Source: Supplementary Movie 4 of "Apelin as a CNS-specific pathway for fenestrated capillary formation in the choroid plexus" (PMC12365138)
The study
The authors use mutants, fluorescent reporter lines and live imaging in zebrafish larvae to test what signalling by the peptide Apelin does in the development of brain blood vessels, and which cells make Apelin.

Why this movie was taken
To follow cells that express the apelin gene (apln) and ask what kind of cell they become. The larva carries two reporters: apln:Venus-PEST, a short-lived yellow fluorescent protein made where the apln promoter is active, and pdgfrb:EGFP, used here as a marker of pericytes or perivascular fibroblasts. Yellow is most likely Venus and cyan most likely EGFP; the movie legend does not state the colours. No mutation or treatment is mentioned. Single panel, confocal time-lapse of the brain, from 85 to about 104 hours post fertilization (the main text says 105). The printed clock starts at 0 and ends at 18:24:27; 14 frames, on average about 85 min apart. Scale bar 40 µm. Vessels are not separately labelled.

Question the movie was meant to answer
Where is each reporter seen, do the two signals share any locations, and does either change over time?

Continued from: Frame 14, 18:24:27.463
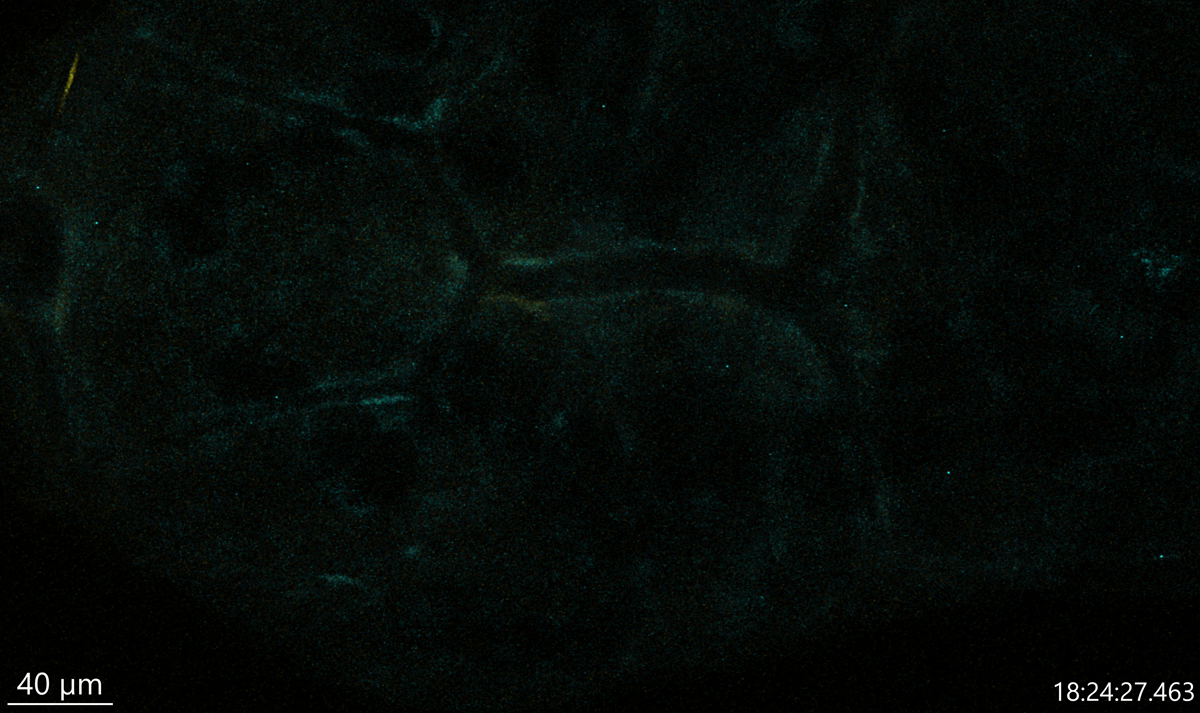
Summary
Apelin is a secreted peptide that in other work promotes endothelial sprouting through Aplnr receptors (PMC7567607), so its producers and the duration of apln transcription shape where vessels receive the cue. Venus-PEST reports recent apln promoter activity, while stable EGFP retains a history of pdgfrb expression.

At 0 h (about 85 hpf), apln was active in paired midline strips, lateral clusters, the front margin of the brain and a band behind the posterior fork of the midline channel. This channel matches the dorsal veins in the paper's movie with labelled vessels. The posterior strips had dimmed by 2:50. By 8:30 the lateral clusters were almost dark. The front margin stayed nearly steady until 11:20. The slender band cell had nearly lost Venus by 14:10, and the brighter anterior strip, halving about every five hours after 2:50, was a trace by 18:24. EGFP stayed weak but persisted along the vessel walls. The loss is probably a gradual decline of apln transcription: Venus fell just as broadly in the vessel movie from 80 hpf, and cells dim at very different rates, which uniform bleaching would not produce. Bleaching and focal drift may still contribute.

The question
The movie answers this partly. Venus marks midline strips, lateral clusters, the front margin and the posterior band; EGFP outlines the walls of the midline channel and its forks, with a few lateral cells (0:00). The signals share locations from the start: EGFP runs through the anterior strips and the posterior bend, and it is not simple bleed-through because equally bright lateral clusters lack it. Venus falls strongly. EGFP at most shared sites stays level or rises by up to about a third, similar to the diffuse signal around it. One posterior strip is the exception: nearly pure Venus at 0:00, it lost Venus by 5:40, and an EGFP line then strengthened until about 14:10-15:30. This is compatible with some apln-expressing cells being, or becoming, pdgfrb-positive perivascular cells. In the zebrafish trunk, weak pdgfrb:GFP marks perivascular fibroblasts and about 2.5-fold brighter GFP marks pericytes (PMC7644104), so the weak EGFP here may favour fibroblasts, without a pericyte reference to calibrate it. It does not prove conversion: neighbouring cells and changing focus remain alternatives, and no single cell was traceable through a switch.

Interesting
1. The two anterior strips lose Venus at different rates: at 8:30 one kept about 60% of its starting signal and its partner about 40%. Paired cells may silence apln independently, perhaps through local oxygen or flow. Confidence is low, since a tilted head would do the same. Volumetric imaging of several larvae with a stable reference reporter would test it.

2. The lateral clusters show no EGFP above their surroundings even when Venus is brightest (0:00), and none replaces it by 8:30. They may be a separate apln source, perhaps neural, that does not follow a pdgfrb route. Confidence is moderate for the absence of EGFP, low for identity. Lineage tracing from apln, with neuronal and glial markers, would identify them.

3. The strips border a dark channel with the branching of the dorsal longitudinal vein and its neighbours (0:00, 14:10). The dorsal longitudinal and posterior cerebral veins supply the hindbrain choroid plexus (PMC2528000), so Apelin from their walls could reach choroid-plexus vessels directly. Confidence is moderate to high for the vein, low for the function. Adding an endothelial reporter to these two reporters and removing apln from the pdgfrb-positive cells would test it.

